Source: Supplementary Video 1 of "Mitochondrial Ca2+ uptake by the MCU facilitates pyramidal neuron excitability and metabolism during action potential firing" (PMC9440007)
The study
The authors use patch-clamp recording and two-photon imaging in acute rat brain slices to study calcium handling by mitochondria, and the role of the mitochondrial calcium uniporter, in pyramidal neurons firing action potentials.

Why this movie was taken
To image calcium in the cytosol and in the mitochondria of the same neuron at the same time. A patch-clamped cortical pyramidal neuron in a Sprague Dawley rat slice (about 32 °C) expresses two virally delivered sensors under the neuronal synapsin promoter, so surrounding tissue can also fluoresce. GCaMP6f (green) reports cytosolic calcium; mitoRGECO1.0 (red) reports mitochondrial calcium. Each is brighter when calcium is higher, and their calcium affinities are similar. No uniporter blocker is mentioned. Current pulses drive a 50 Hz, 4 s train of action potentials (marked "stim" according to the description). Three stacked panels show the same field: GCAMP (top), MitoRGECO (middle), merged (bottom). The printed clock is in seconds, from -27.0 to 39.0, apparently relative to stimulus onset; 45 frames, about 1.5 s apart. No scale is given.

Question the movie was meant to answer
How, when and where do the cytosolic and mitochondrial calcium signals change, if at all, around the action potential train?

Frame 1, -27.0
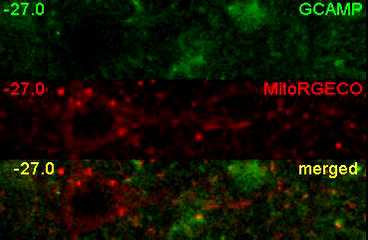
The patched pyramidal neuron is at rest, with its cytosolic calcium low. Its cell body and the dendrite extending from it are barely distinguishable from, or darker than, the GCaMP6f haze of the surrounding neuropil, and brighter neighbouring profiles probably belong to other sensor-expressing cells. Low GCaMP6f signal could also partly reflect weak expression or washout into the pipette, so it does not give an absolute calcium level.

MitoRGECO outlines the cell better. Mitochondria fill the cytoplasm around a dark, mitochondrion-free nucleus, and elongated ones lie along the path of the presumed apical dendrite. Their dim signal fits low matrix calcium at rest. The scattered bright puncta may be mitochondria with more calcium or more sensor, or sensor accumulated in lysosomes; a single frame cannot tell these apart.

From other work, each action potential opens voltage-gated calcium channels in the soma and dendrites, and pumps and exchangers then clear the calcium. Mitochondria can take some of it up through the uniporter, driven by their membrane potential, and release it more slowly, largely by sodium–calcium exchange. Matrix calcium can also stimulate ATP production. The 50 Hz train will test whether this neuron's firing load reaches its mitochondria, where, and with what delay and duration relative to the cytosol.

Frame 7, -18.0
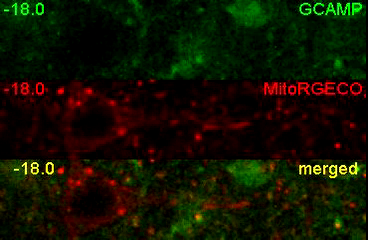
The neuron stays at rest over these nine seconds. GCaMP6f shows no calcium transient in its cell body or apical dendrite, and MitoRGECO stays similarly dim around the nucleus and along the dendrite, with only frame-to-frame flicker. At this sampling rate there is no sign of spontaneous bursting or of calcium slowly loading into the matrix, so uptake and extrusion across the inner mitochondrial membrane are probably near balance. A brief response to a single spike could still fall between frames.

The mitochondria hold their positions, including the elongated ones in the dendrite, so a later brightening there could be assigned to the same organelles. The bright puncta are also steady, which argues against brief calcium bursts inside them. A couple outside the cell body, beside the dendrite and farther out, appear in both channels. These may be autofluorescent lysosomal material such as lipofuscin, or other labelled processes, so puncta are a poor guide to matrix calcium.

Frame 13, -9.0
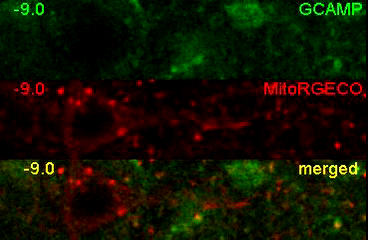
The neuron remains at rest, and neither calcium pool visibly changes over these nine seconds. Its cell body still shows no rise in GCaMP6f, and MitoRGECO stays evenly dim in the mitochondria around the nucleus and along the presumed apical dendrite. Calcium entry at the resting potential is therefore probably matched by extrusion, with too little reaching the matrix to load it measurably.

The neighbouring GCaMP6f-positive cell and the neuropil also vary only by flicker, so there is no sign of a network burst or a spreading depolarization, either of which could load mitochondria independently of the patched cell's spikes. Nor does MitoRGECO drift steadily up or down across 18 s of baseline, as it might with marked bleaching or a slow loss of cell health. A sustained change in either sensor once the train begins would thus stand out as a response to firing.

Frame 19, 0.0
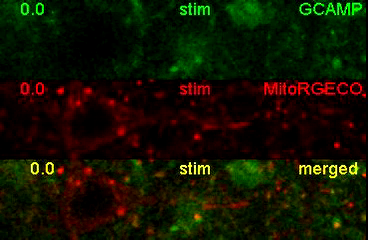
The neuron has reached the marked start of its train, but neither calcium compartment has visibly responded. GCaMP6f stays low in the cell body and along the presumed apical dendrite, and MitoRGECO is no brighter around the nucleus or in the elongated dendritic mitochondria than the flicker of the preceding frames.

This probably reflects timing rather than a failure of calcium entry. At 50 Hz spikes come every 20 ms, and in other neurons GCaMP6f needs tens of milliseconds and several spikes to brighten clearly, so this frame was probably scanned at or just before the first spikes. A missed train or weak GCaMP6f expression in this cell would look the same, and the next frames, still within the 4 s of firing, should separate these.

The matrix therefore enters the train from a stable 27 s baseline, with no sign that mitochondria were loading beforehand.

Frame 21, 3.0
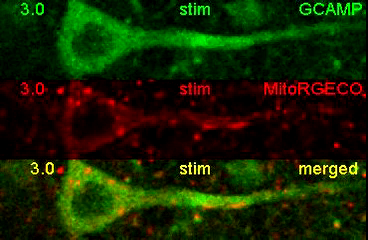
The neuron is firing, and calcium floods its cytosol before its mitochondria clearly respond. At 1.5 s GCaMP6f has risen along the apical dendrite and, somewhat less, in the cell body; by 3.0 s both are strongly bright. This fits spikes invading the dendrite and opening voltage-gated channels. The dendrite's high surface-to-volume ratio could explain its small lead, although the resting cell body sits so near the display's dark limit that its first rise may be underestimated. So small a rise at 1.5 s suggests the spikes began later than the clock's zero. The nuclear region also brightens by 3.0 s, to a bit under half of the surrounding cytoplasm. Calcium may be reaching the nucleus, but less sensor there and out-of-focus cytoplasm prevent a direct comparison.

MitoRGECO is almost unchanged at 1.5 s. By 3.0 s it is up by roughly 80% in the elongated mitochondria of the thicker dendrite and by roughly 40% around the nucleus, so the dendritic mitochondria seem to load first, consistent with early uniporter uptake. Bleed-through adds little, because the GCaMP6f rise at 1.5 s hardly moved MitoRGECO.

The neighbouring cell and the puncta outside the neuron do not brighten, so the response belongs to the patched cell. A missed train, or GCaMP6f too weak to report, is now ruled out.

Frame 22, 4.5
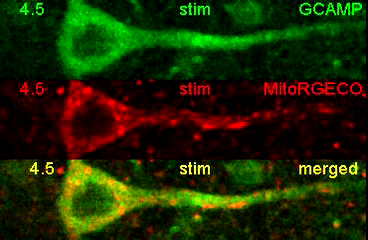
The neuron's mitochondria are now loading calcium in earnest, while the rise in its cytosol is slowing. Over 1.5 s GCaMP6f gains only about a fifth more in the cell body and less than a tenth in the thicker part of the dendrite, so calcium entry and clearance are probably approaching balance, although sensor saturation could hide a further rise. MitoRGECO meanwhile climbs sharply in the mitochondria packed around the nucleus, where its increase above rest more than triples, and more elongated ones become visible farther out along the dendrite. This gain is far out of proportion to the small GCaMP6f change, so bleed-through cannot explain it.

The matrix thus seems to integrate the sustained cytosolic load, most likely through the uniporter. From other work, MICU1–MICU2 block this channel at resting calcium and release it when cytosolic calcium rises (PMC7434445), which may contribute to the lag, as may slow sensor kinetics. The cell body gains most here; the dendritic mitochondria were already proportionally brighter at 3.0 s, so their later increase is smaller.

Puncta outside the neuron remain unchanged, so the loading follows this cell's own firing. Whether uptake continues once spiking stops remains open, since "stim" is still displayed.

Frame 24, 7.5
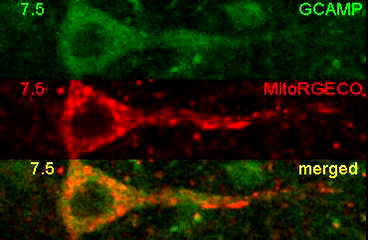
The train has ended, and the neuron is clearing its cytosol from the distal dendrite inward while its mitochondria hold on to their calcium. At 6.0 s "stim" is gone; GCaMP6f is only slightly lower in the cell body but has already lost about a third of its rise in the distal dendrite. By 7.5 s only about a fifth remains there, against a little under half in the proximal dendrite and a little over half in the cell body. Pumps and exchangers at the plasma membrane and ER probably drive this once spike-evoked entry stops, and the thin dendrite's high surface-to-volume ratio likely speeds its clearance.

MitoRGECO makes its last gain by 6.0 s, mainly around the nucleus, and is then flat to 7.5 s in both the cell body and the dendrite. A steady matrix signal against a falling cytosolic one shows the two pools have separated and excludes bleed-through. The last spikes may have come after 4.5 s, so the final gain could belong to the end of the train rather than to uptake after it; in mouse cortical pyramidal neurons, matrix calcium peaks about 0.1 s after a 1 s train at this frequency (PMC8906805). Efflux is evidently too slow to unload the matrix yet. Mitochondria may also be helping to clear the cytosol, but without uniporter block their share cannot be judged.

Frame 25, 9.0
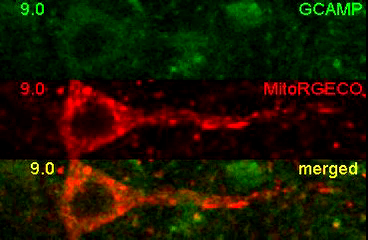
The neuron has now cleared most of its cytosolic calcium, while its mitochondria remain loaded. Over this 1.5 s GCaMP6f in the cell body and proximal dendrite roughly halves, to about a quarter and a fifth of its peak rise, so a faint rim still surrounds the nucleus; the thicker mid dendrite and the distal dendrite are almost back to rest. The cell body thus finishes after the thinner dendrite, as expected if its larger volume per membrane area slows extrusion. The nuclear region dims in step with the cytoplasm around it.

MitoRGECO falls by only 2–3% of its gain around the nucleus and in the thicker dendrite, so the matrix is on a plateau. With cytosolic calcium this low, uniporter uptake has probably almost stopped, leaving slow efflux and matrix buffering, for example by phosphate, to set how long the load lasts. A few of the brightest mitochondria reach the display's limit, which could hide a small early decline there. Any calcium leaking out is evidently removed fast enough for GCaMP6f to keep falling. The matrix therefore retains a trace of firing while the cytosol loses it, which could prolong stimulation of ATP production, though metabolism is not measured here.

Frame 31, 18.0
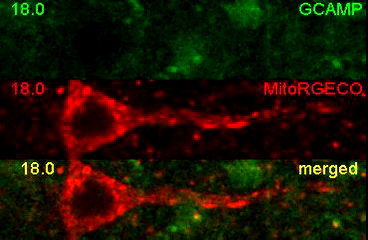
The neuron finishes clearing its cytosol while its mitochondria give up their calcium only slowly. The faint GCaMP6f rim around the nucleus shrinks to about a tenth of its peak rise by 10.5 s, drops below the surrounding neuropil by about 12 s, and is back at its resting level by about 16–18 s. This small tail probably reflects the last extrusion and calcium unbinding from buffers and sensor; mitochondrial release could contribute, but nothing here isolates it.

MitoRGECO remains high around the nucleus and along the dendrite. It dims gradually and to a similar small degree in both places, so that at 18 s more than 90% of the gain is still there around the nucleus and in the main dendrite. Matrix efflux, probably by sodium–calcium exchange, therefore seems to be outpacing uptake, but far more slowly than the cytosol cleared. Slow sensor unbinding or some bleaching could add to this small change, though the flat baseline argues against marked bleaching. More than 12 s after firing should have ended, the matrix still carries most of its load, without measurably raising cytosolic calcium.

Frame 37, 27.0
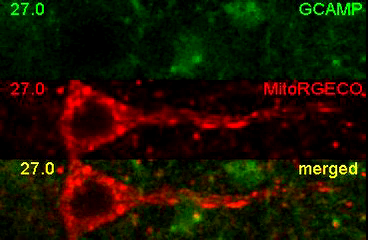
The neuron's mitochondria keep unloading, but only very slowly, while its cytosol stays at rest. Over these nine seconds MitoRGECO loses only a few percent of its gain around the nucleus and in the bright elongated mitochondria of the dendrite, and slightly more in the proximal dendrite. Around the nucleus, what little fades is lost by about 22 s, after which the signal is level. The change is gradual, with no step, as expected if sodium–calcium exchange slowly drains a matrix whose calcium is largely buffered. Puncta outside the cell stay about as bright, so a focus shift or general loss of signal is less likely, though they may not bleach like the sensor.

GCaMP6f shows no second rise in the cell body or dendrite, so renewed firing is not visibly topping up the matrix, and any calcium leaving it is probably extruded or taken into the ER as fast as it emerges. More than 20 s after the train, about 85–90% of the mitochondrial gain remains.

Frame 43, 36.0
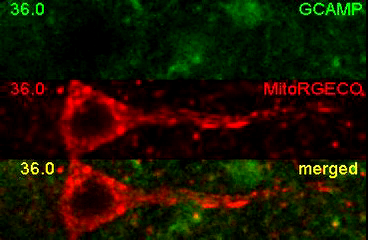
The neuron's mitochondria still hold much of the calcium they took up during the train, and they lose little more over these nine seconds. MitoRGECO fades slightly at most in the mitochondria around the nucleus, by an amount close to frame-to-frame flicker, and the elongated dendritic mitochondria stay almost as bright and in place. Both remain clearly above their resting signal about 30 s after firing should have ended, whereas the cytosol cleared within several seconds. Efflux, probably by sodium–calcium exchange, therefore seems to be the slow step, with matrix buffering likely prolonging it.

A few compact spots in the cell body keep their brightness. They could be mitochondria that are more loaded or richer in sensor, or lysosomal sensor, so the filamentous mitochondria are the safer guide to unloading.

GCaMP6f stays low in the cell body and dendrite, so no visible new calcium entry sustains the load. A second train now would probably add to a matrix that has not yet recovered.

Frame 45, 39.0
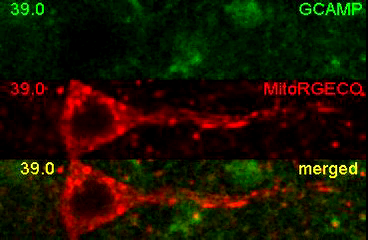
The neuron ends the recording with its two calcium pools still out of step: the cytosol is at rest and the mitochondria are still loaded. Over these last three seconds MitoRGECO slips by only a few percent around the nucleus and in the bright elongated dendritic mitochondria, too little and too brief to call a new phase, and GCaMP6f stays low in the cell body and dendrite. The matrix's full recovery time lies beyond the movie.

Taken together, firing raised cytosolic calcium in the dendrite and cell body within seconds. The mitochondria in both places followed with a lag, those in the dendrite ahead of those around the nucleus, reached their peak about when the train ended, and have held most of that gain for more than 30 s since. They have kept their positions and filamentous form, with no visible swelling or fragmentation, so this looks like a tolerated load. Uniporter uptake and slow sodium–calcium exchange remain the likely routes, but without blockers this movie does not test either.

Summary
Firing brings calcium into this pyramidal neuron's cytosol, probably through voltage-gated channels; mitochondria take some up, probably through the uniporter, and release it slowly. From -27 to 0 s both pools are steady and low. At 1.5 s GCaMP6f rises in the apical dendrite and, a little less, in the cell body, and by 3.0 s strongly in both. MitoRGECO is modestly brighter at 3.0 s, proportionally more in the dendrite than around the nucleus, then climbs sharply by 4.5 s while the cytosolic rise slows. After the train GCaMP6f falls steeply by 7.5 s, earliest in the distal dendrite; about a quarter of the somatic rise remains at 9.0 s, and rest is reached by about 16–18 s. MitoRGECO peaks at 6.0–7.5 s and then dims only slightly, keeping roughly 80–90% of its gain around the nucleus and in the main dendrite at 39 s. The mitochondria keep their positions and filamentous form. Their matrix therefore holds a record of firing that outlasts the cytosolic signal, and could prolong support for ATP production.

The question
The movie answers the question clearly for order, place and persistence in this one neuron, but only partly for exact timing. Calcium rises in cytosol and mitochondria of both cell body and apical dendrite. Cytosol leads (1.5 s), mitochondria follow (3.0–4.5 s), and the pools diverge at 7.5 s, when GCaMP6f is falling but MitoRGECO is at its peak. At 18 and 39 s only the mitochondria remain loaded. By interpolation the half-rise of MitoRGECO trails that of GCaMP6f by roughly 1–1.5 s, but 1.5 s sampling, different sensor kinetics and uncertain spike onset leave the true lag open, as well as whether any uptake followed the last spike. Full mitochondrial recovery lies beyond the recording. The route is untested here; the study's second movie, in other neurons with a cytosolic dye, shows a larger and longer cytosolic rise with the uniporter blocker Ru360, which supports uniporter uptake.

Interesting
First, elongated dendritic mitochondria are already brighter than most perinuclear ones at -27 s, stay among the brightest, and reach nearly half of their peak rise by 3.0 s, when the cell body has reached about a quarter. They may see calcium sooner or higher, or take it up faster; their resting brightness may simply reflect more sensor. I am confident of the differences, not their cause; faster scanning and calibration with ionophore, or a calcium-insensitive matrix marker, would separate these.

Second, mitochondria remain loaded from 18 to 39 s without visibly raising GCaMP6f. In mouse cortical pyramidal neurons, large matrix loads after 50 spikes decay with a slow component of about 22 s (PMC8906805); this neuron, after up to 200 spikes, keeps its load even longer. Slow sodium–calcium exchange and matrix buffering could explain this, with released calcium promptly extruded. Retention is clear, apart from possible slow sensor unbinding or saturation; the mechanism is a guess. Longer imaging with exchanger (NCLX) knockdown and a faster, lower-affinity matrix sensor would test it, and a second train would show whether loads add up.

Third, the nuclear region brightens strongly in GCaMP6f during the train, to almost half of the surrounding cytoplasm's rise at 4.5 s, and fades with it. In hippocampal neurons calcium crosses the nuclear envelope freely (PMC1950097), so it probably enters the nucleus here and could influence transcription, but out-of-focus cytoplasm contributes, since MitoRGECO also rises there somewhat. I am unsure of the share; a nucleus-targeted sensor with z-stacks would decide.

